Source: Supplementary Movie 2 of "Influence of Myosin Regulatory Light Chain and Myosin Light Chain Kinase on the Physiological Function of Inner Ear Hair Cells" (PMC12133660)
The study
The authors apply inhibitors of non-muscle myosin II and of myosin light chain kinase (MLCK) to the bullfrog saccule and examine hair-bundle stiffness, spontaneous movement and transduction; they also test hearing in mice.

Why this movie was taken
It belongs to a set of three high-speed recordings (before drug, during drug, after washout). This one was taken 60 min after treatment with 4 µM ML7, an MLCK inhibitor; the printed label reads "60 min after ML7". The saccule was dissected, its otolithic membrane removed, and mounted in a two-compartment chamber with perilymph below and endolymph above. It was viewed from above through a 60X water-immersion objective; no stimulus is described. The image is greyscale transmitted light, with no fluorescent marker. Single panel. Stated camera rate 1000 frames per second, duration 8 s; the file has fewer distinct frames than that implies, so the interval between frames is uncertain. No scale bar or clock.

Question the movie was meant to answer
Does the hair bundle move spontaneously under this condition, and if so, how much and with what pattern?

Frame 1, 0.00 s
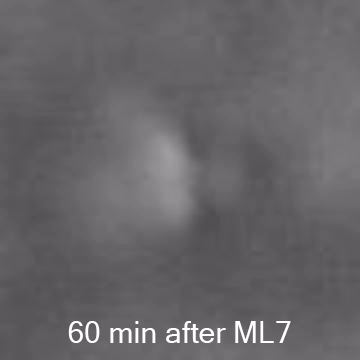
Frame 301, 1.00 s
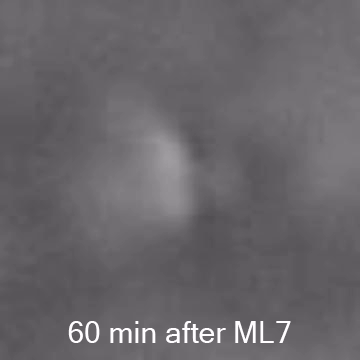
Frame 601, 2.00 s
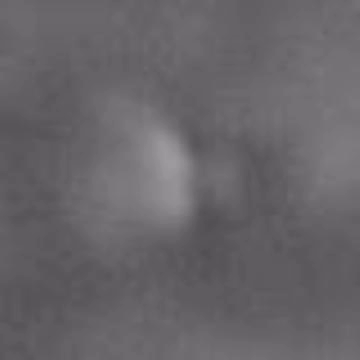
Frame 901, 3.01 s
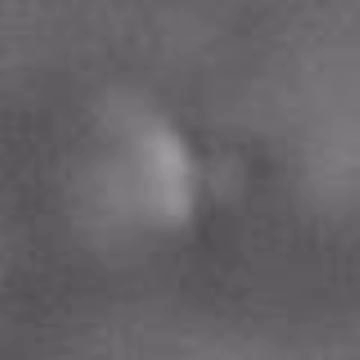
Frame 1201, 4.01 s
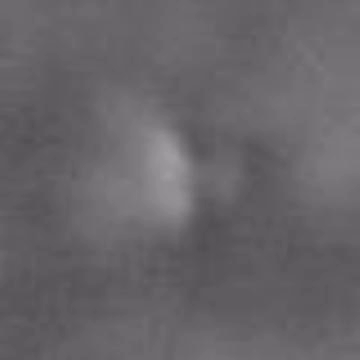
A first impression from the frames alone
ML7 goes with a one-sided change: the bulb-side dwell lengthens about 20-fold, the opposite dwell only shortens modestly. In this movie the bundle leaves its bulb-side line three times in 8 s and holds the displaced position for only 0.17-0.23 s, so about 92% of the time is spent toward the bulb. My notes on the pre-drug recording give about 20 bulb-side visits of about 0.09 s and about 23% occupancy, which implies about 0.3 s per visit to the other side. The other-side dwell therefore falls by only about 1.5-fold, while the bulb-side dwell rises from about 0.09 s to 1.5-2 s. The distance between the two positions is similar. Slow motors in general should lengthen both dwells, and lost tip links should abolish the steps, so neither fits well. Inference: exit from the bulb side is selectively hindered. If that is the open-channel side, the motors may settle at a tension too high for the channels to reclose. A small constant bias from altered myosin II tension, or an off-target effect of ML7 on a calcium-dependent kinase, could do the same.

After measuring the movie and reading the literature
ML7 holds the hair bundle toward its tall side
In one filmed frog hair bundle, the kinase inhibitor ML7 went with rests toward the tall edge that last seconds instead of about a tenth of a second, while three brief swings the other way kept nearly their normal length; the source paper already plots this and proposes why.

What cannot be settled comes first. These files hold one ML7-treated bundle, three excursions, no vehicle series, no applied bias and no current, so the cause of the change is untested here.

A frog saccular bundle left alone flips between a position toward its tall edge, where channels tend to be open, and one toward its short edge. The first reader saw that with ML7 only one of these rests becomes much longer. I tracked the bundle in all six movies.

The observation holds. Before the drug the bundle makes 20 bulb-side visits of 0.12 s with 0.28 s between them. With ML7 it is on the bulb side 91% of the time and leaves three times, for 0.23-0.25 s. The two complete bulb-side rests last 1.5 and 2.0 s, or 2.4 s per exit with the cut-off ends: 15 to 20 times longer. The opposite rest is 0.85 of control (0.73-1.00). Step size is similar, 4.4 and 4.6 px, by a second method that I ran because one edge measure disagreed. Washout is intermediate: 2.1-fold and 0.74-fold. Peptide 18 stops the bundle, and a 1 px step injected there is recovered.

Hindered exit from the open side fits best, at about 0.5. General slowing should lengthen both rests, and broken tip links should abolish the steps. A shifted operating point is not excluded, since the opposite rest may have shortened somewhat and ML7 softens bundles. Blebbistatin does not arrest bundles, yet its 30-min trace shows longer, multi-peaked positive phases, so myosin II is not cleared.

Some evidence goes against the simple account. Open probability goes on rising through ML7 washout although oscillation returns, so the two do not move together. In the printed 4 µM trace the 60-min excursions are smaller than the 30-min ones, whereas this movie keeps full steps. The long plateaus look flat before each exit, which noise-triggered escape would also give.

The source paper has the finding. Figure 3B,C plots the long positive plateaus and brief negative excursions; the text says both MLCK inhibitors freeze bundles toward the tall edge; the Discussion and Fig. 7 propose failed motor descent. Figure S4B, captioned as these movies' traces, could not be opened. The nearest independent paper, on quiescence after overstimulation, differs in cause. What remains is dwell arithmetic from one bundle, chiefly the nearly spared negative rest, and a note that 'completely inhibited' is too strong.

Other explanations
1. Shift of operating point (bias from altered tension or softer pivots). For: ML7 softens bundles (Fig. 2D). It would usually also shorten the opposite rest; the interval 0.73-1.00, and 0.74 at washout, allow some shortening, so this is not excluded. Blebbistatin softens bundles too; its traces keep oscillating, but the 30-min trace shows longer, multi-peaked positive phases (Fig. 3A), so a myosin II contribution is weaker, not absent. Absolute rest positions could not be registered between movies. Likelihood 0.25.
2. Run-down or time without vehicle. For: no vehicle series; ML7 open-probability rise not reversed. Against: S3 and Fig. 3B,C recover; open probability is flat over 60 min in blebbistatin, a partial time control. 0.1.
3. Off-target kinase. For: whole-saccule drug. Against: peptide 18, with a different mechanism, acts in the same direction. 0.1.
4. Tracking, compression or clock. Against: injection test, bulb agreement, still background; a uniform clock error cannot give both ratios. 0.01.
5. General motor slowing or lost tip links. Against: opposite rest not longer, full steps remain. 0.04.

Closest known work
PMC12133660 (opened; the source): same condition, direction and mechanism. Left as new: dwell arithmetic from one bundle.
PMC3591416 (opened in passages), nearest independent paper: bullfrog saccular bundles fall quiescent after large positive deflection and recover; calcium matters and offset alone does not explain the quiescence. Same: reversible arrest in this preparation. Differs: mechanical cause, no kinase, no comparison of the two dwells in the passages read.
PMC3313926 (opened in passages): loaded bundles; no dwell-asymmetry passage found.
PMC3317649 (abstract only): MLCK-deficient mouse inner hair cells, hearing loss; no bundle oscillation.
Searches returned no other paper on MLCK and bundle oscillation; the classic papers on oscillation under steady force were not in the results.

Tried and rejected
SVD score as position: arbitrary sign, mixed with drift. Steepest-edge step size: disagreed with the tracker; checked and replaced by template matching. Absolute rest position across S1-S3: focus and framing differ, no claim. Within-phase slopes as climb and slip speeds: S2 negative phase +7.5 px/s against -3.3 px/s in S1, contrary in sign to spared climbing; but the fits include the return step, so I use them neither for nor against. Exit-time statistics: 3 events, too few. Fig. S4 image: not accessible.

